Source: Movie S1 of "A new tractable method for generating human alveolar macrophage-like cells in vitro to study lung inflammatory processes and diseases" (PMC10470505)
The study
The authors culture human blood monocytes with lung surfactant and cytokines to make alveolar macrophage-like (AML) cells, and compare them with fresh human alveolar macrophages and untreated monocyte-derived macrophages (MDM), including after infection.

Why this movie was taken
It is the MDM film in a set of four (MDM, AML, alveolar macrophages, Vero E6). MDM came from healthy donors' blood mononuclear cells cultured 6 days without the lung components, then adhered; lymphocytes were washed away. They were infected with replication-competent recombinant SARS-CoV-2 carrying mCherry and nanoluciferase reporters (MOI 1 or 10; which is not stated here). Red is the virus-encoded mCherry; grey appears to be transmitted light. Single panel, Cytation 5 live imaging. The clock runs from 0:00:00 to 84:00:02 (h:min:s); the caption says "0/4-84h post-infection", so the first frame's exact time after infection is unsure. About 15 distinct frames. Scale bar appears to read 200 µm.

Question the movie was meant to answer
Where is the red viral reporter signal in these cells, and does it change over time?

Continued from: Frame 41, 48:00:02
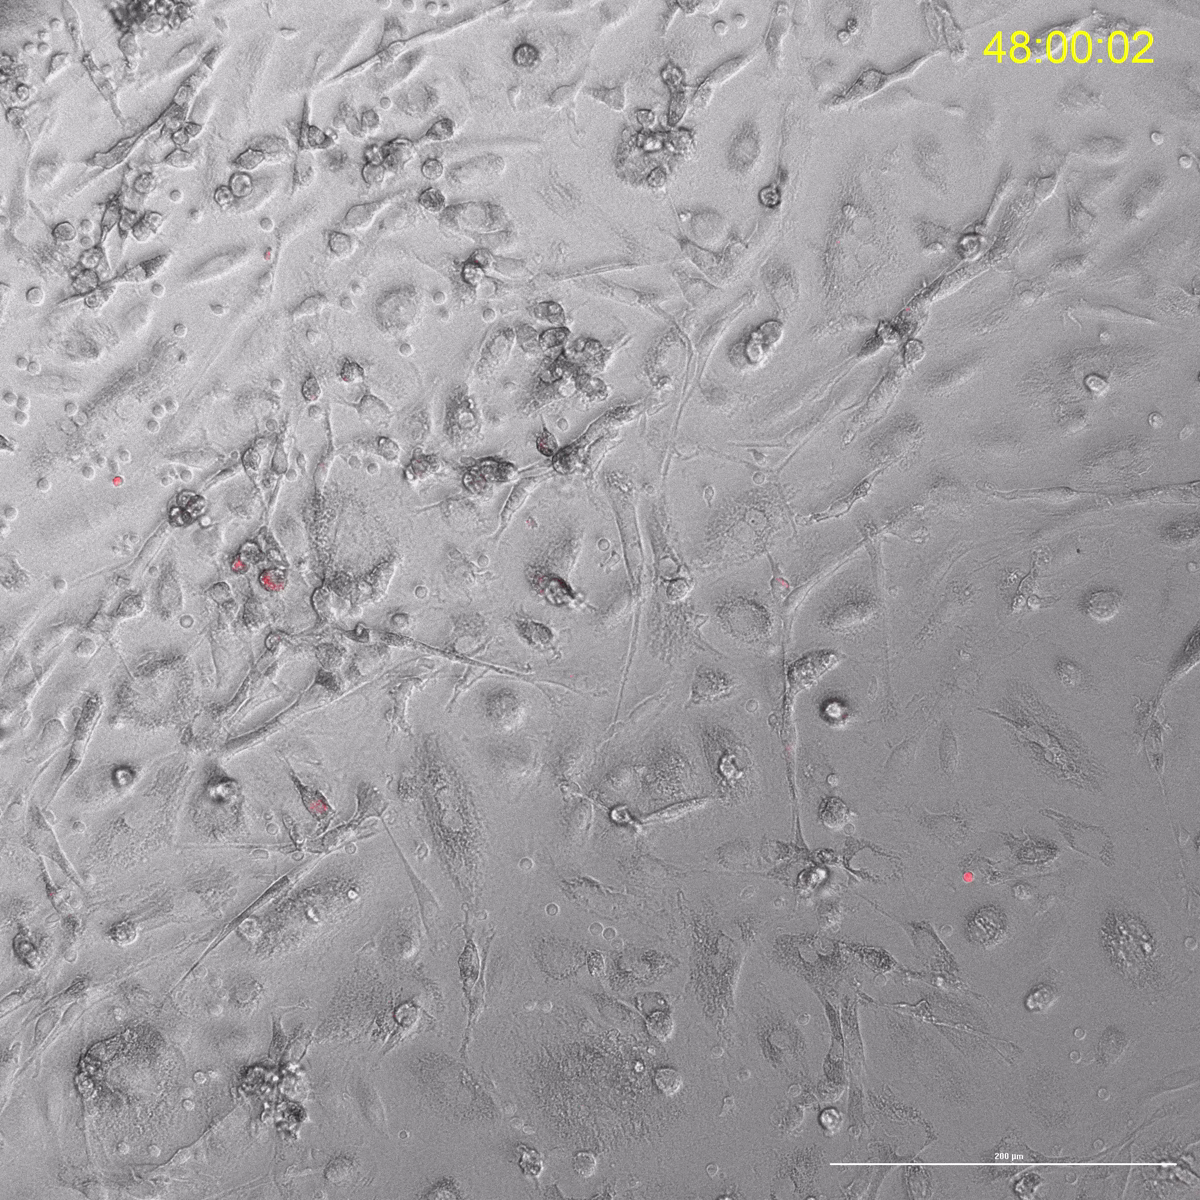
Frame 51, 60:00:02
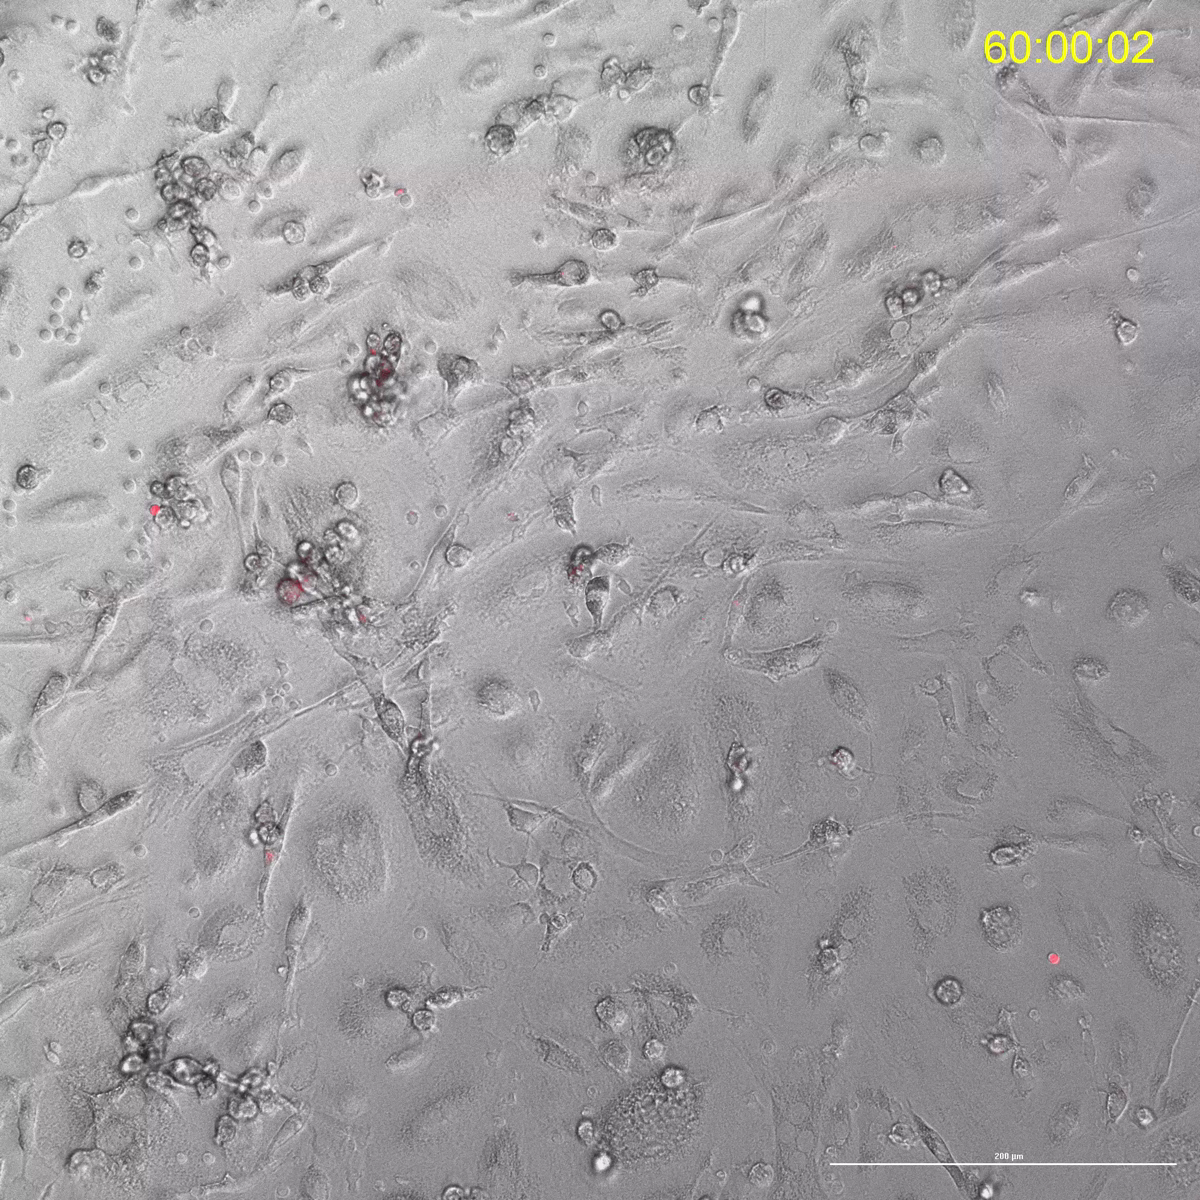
The macrophages and rounded cells have gathered into tighter refractile clumps, and much of the mCherry now lies within them rather than spreading through the adherent layer. The rounded labelled cell has probably joined the clump now lying over the giant flat macrophage. A second clump with hazy internal signal has formed where only a few rounded cells lay at 48 h. Cell-cell adhesion and phagocytes collecting dying cells could concentrate existing label this way. New expression or autofluorescence from dying cells is also possible, and the clumps' thickness blurs which cell holds the signal.

A small, evenly labelled sphere now touches another clump, probably the one that lay alone nearby. The brightest isolated sphere, if the same body, has moved about 70 µm while neighbouring granular cells barely shifted, so it is probably a loosely attached cell or remnant. Nearly all spread macrophages remain dark and well attached, which still argues against productive, spreading infection.

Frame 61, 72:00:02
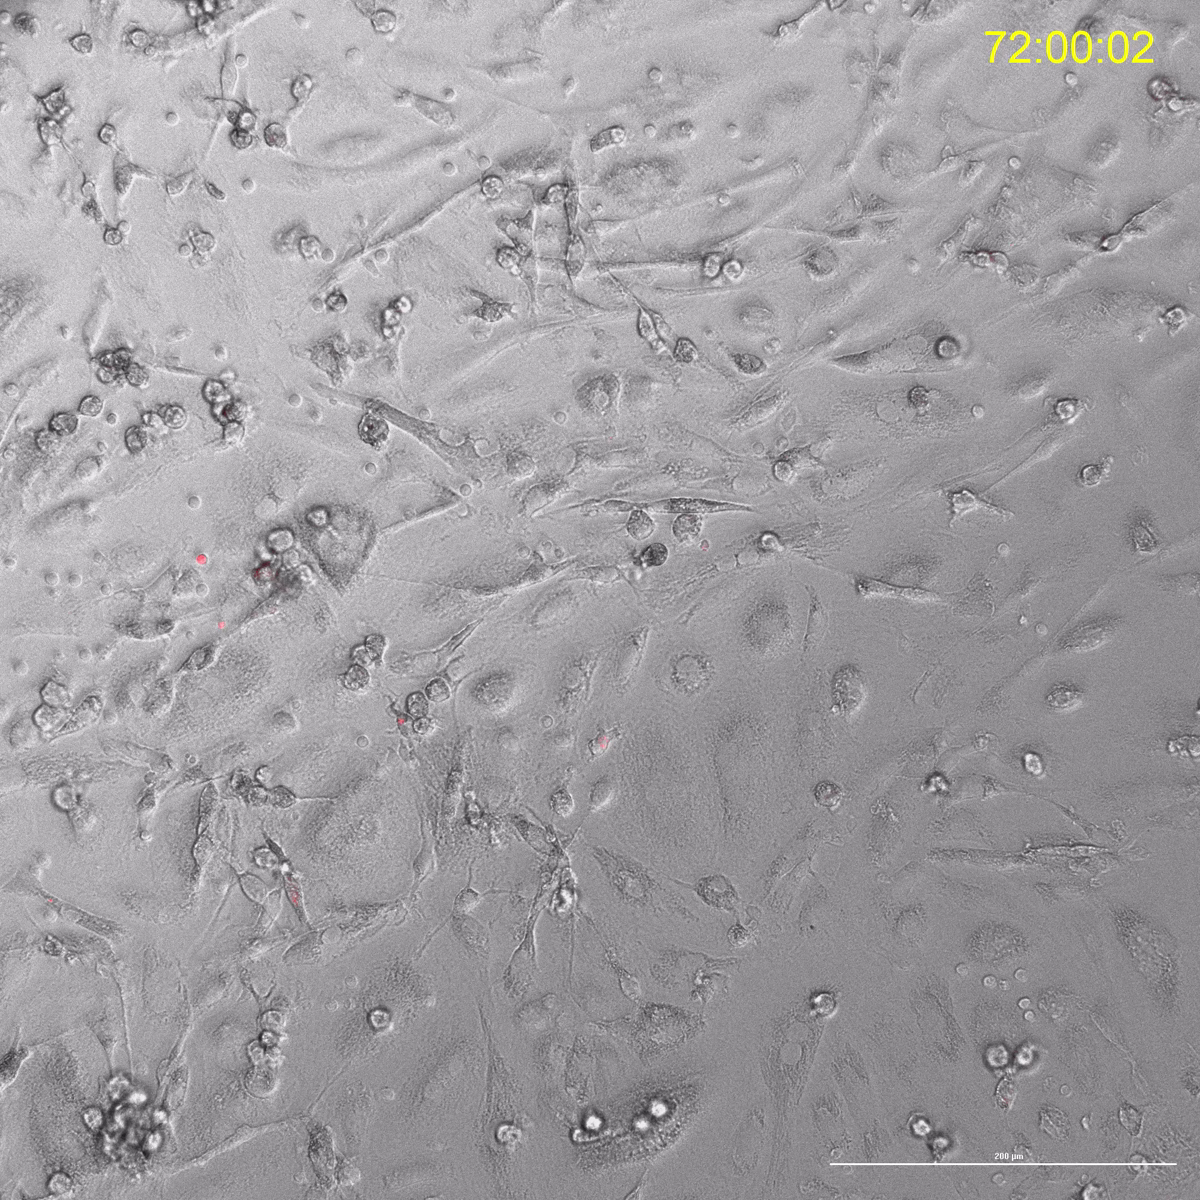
Most of the macrophage clumps that held label have broken up or shrunk, and visible mCherry has fallen to about half, so its concentration at 60 h was temporary rather than the start of a growing infection focus. The clump with hazy internal signal is gone from its site. The one over the giant flat macrophage is smaller and holds a dim, patchy rounded cell, perhaps the long-lived labelled one. Detachment, migration or engulfment could each explain this, and 12 h gaps cannot separate them.

The remaining mCherry is sparse: a small sphere now lies free, about 40 µm from where one touched a clump, a compact patch sits in a small dark cell against a group of rounded cells, and a faint patch marks another small cell. A spindle-shaped cell with refractile bodies at its end carries specks along its length; it lies about 30 µm from a similar labelled group at 60 h and is probably the same cell, still holding its label. The brightest isolated sphere has left its site, as a loosely attached body might.

Several granular macrophages have hardly moved and stay dark; one carries bright refractile spheres, possibly dying cells bound for engulfment. Such persistence without spread still favours restricted or abortive infection, with engulfed label or autofluorescence contributing.

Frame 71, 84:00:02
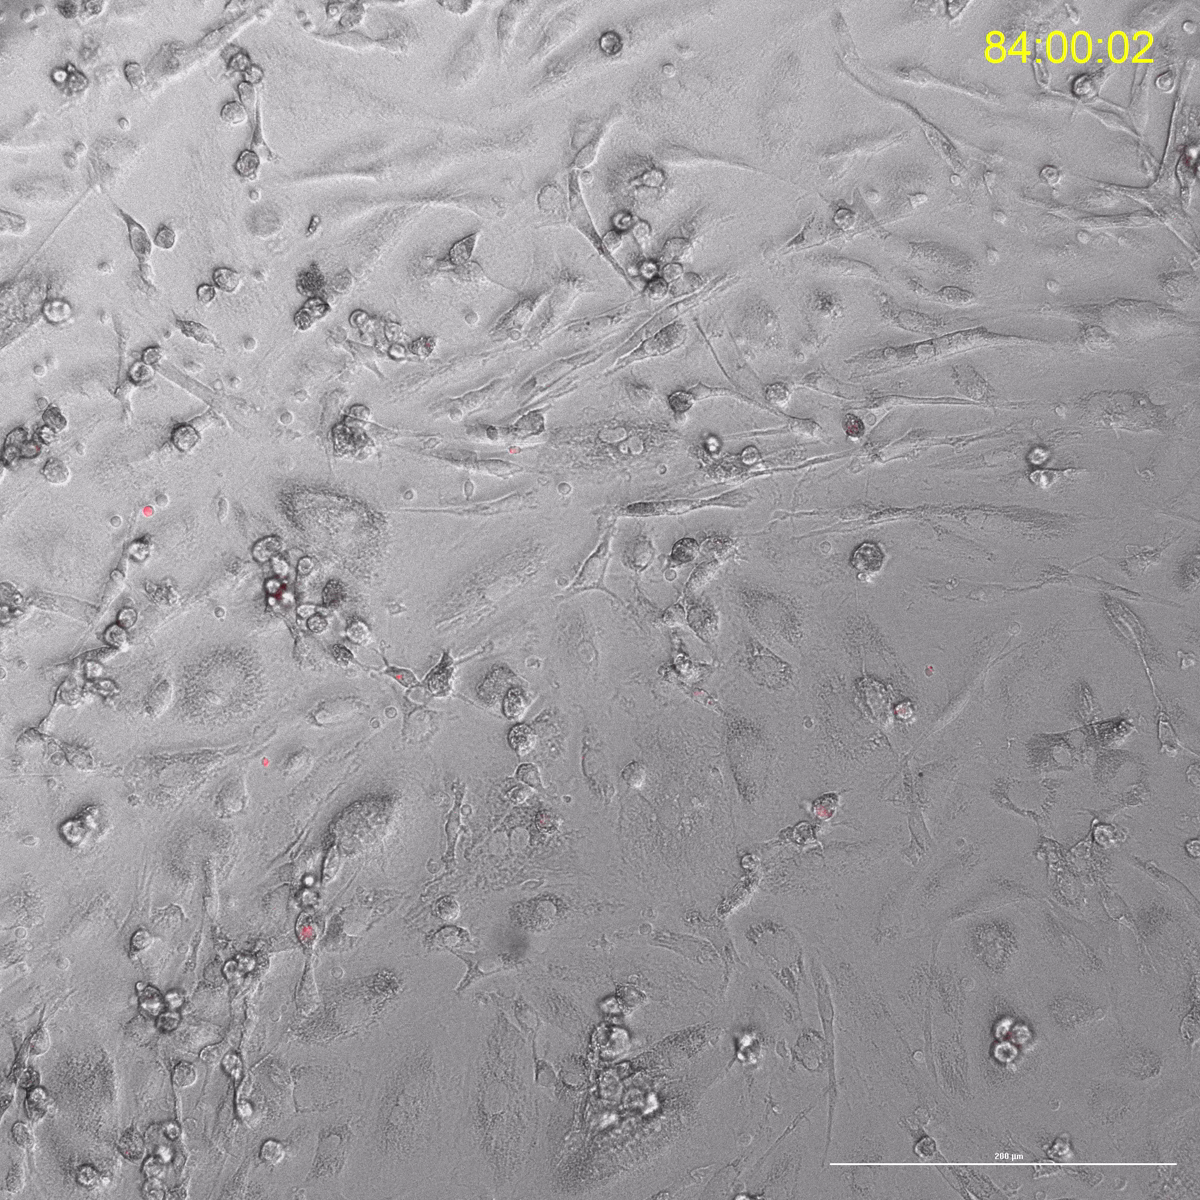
The macrophages end the film without a spreading infection. At 84 h mCherry marks about fifteen small sites against about ten at 72 h, which stays within the earlier range, and nearly all spread and giant macrophages remain dark. Several sites probably continue from 12 h earlier. A compact patch of unchanged brightness lies in a small elongated cell about 26 µm from a similar one at 72 h, and an oval cell with a process, about 20 µm from the speckled spindle-shaped cell, now holds its label in one patch that reads about twice as strong. Such gathering fits vesicular or engulfed material, though weak expression remains possible. A few sites look new, including two rounded cells where only dark or barely labelled cells lay before; migration, focus or limited expression could each account for them. The brightest free sphere, if the same body, has moved about 40 µm. It matches the neighbouring unlabelled spheres in size, so it may be a labelled residual blood cell or remnant rather than a macrophage.

The macrophage that carried refractile spheres is now overlain by more rounded bodies, which fits gathering or engulfment of dying cells. The giant flat macrophage lies as a broad granular sheet, while the clump beside it still holds a small, patchy signal.

Overall, the film favours sparse uptake with restricted or abortive expression; it cannot exclude autofluorescence or measure virus release.

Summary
Monocyte-derived macrophages are adherent, motile phagocytes that can engulf virus and dying cells. A virus-encoded reporter rises only if the viral genome escapes to the cytosol, is translated and is copied; engulfed label should persist or fade. At 0 h, mCherry lay mainly in clumps of rounded cells and in small spots, while most spread macrophages were dark or faint. By 12 h it had shrunk to fewer, smaller sites, partly because brighter transmitted light washes out weak signal. From 24 to 84 h it stayed in scattered cells, small spheres and clumps, varying about twofold without a trend. A few small sites brightened, as at 48 h, but none seeded spread. At 60 h clumping concentrated label briefly; the labelled clumps had largely broken up by 72 h, leaving about ten sites, and about fifteen at 84 h. Meanwhile the macrophages elongated, formed chains by 36 h, and gathered and released refractile cells. Most stayed spread, so widespread killing was not evident. Restricted or abortive infection probably explains this, with engulfed label or autofluorescence contributing.

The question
The movie answers partly. The reporter signal lies in a minority of cells: rounded cells and clumps at 0 h, compact patches in spindle-shaped or rounded cells at 12 and 36 h, clumps at 60 h, and scattered cells and free spheres at 84 h. Nearly all spread and giant macrophages remain dark. Signal drops between 0 and 12 h, then changes place more than amount, without sustained spread. The early drop exceeds what the display change alone should cause, judging by alveolar macrophages in a companion film, but its size is uncertain and few cells can be matched. In the companion Vero E6 film, mCherry fills whole cells, covers about a quarter of the field by 24 h and more than half by 36 h, and saturates the image by 48 h, so the reporter virus can spread and these macrophages do not show it. Without an uninfected control, the films cannot separate new mCherry from engulfed label or autofluorescence, and they do not measure infectious virus.

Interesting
1. The small smooth spheres, abundant at 0 h, are much sparser by 84 h. Macrophages may have engulfed residual blood cells, though detachment is equally possible. The decline is fairly clear, its cause uncertain. Prelabelling lymphocytes and red cells with a pH-sensitive dye, with and without an engulfment blocker, would test this.

2. Elongated cells become common and, by 84 h, partly aligned in parallel. The companion film of alveolar macrophage-like cells, also grown from monocytes, shows the same change, while fresh alveolar macrophages stay mostly round. This could be macrophage polarisation, a response to infection, or outgrowth of contaminating stromal cells. I am confident of the shape change but not of cell identity. Mock-infected cultures filmed in parallel and stained for CD68 and a fibroblast marker would help.

3. Giant, flat macrophages, some with several nucleus-like clear areas, show no clear mCherry. They may be fused cells that restrict expression or degrade the virus, but thin cytoplasm could hide weak signal. Fusion and restriction are both tentative. Nuclear and membrane stains, plus viral RNA in situ hybridisation for genomic and subgenomic RNA, would test them.

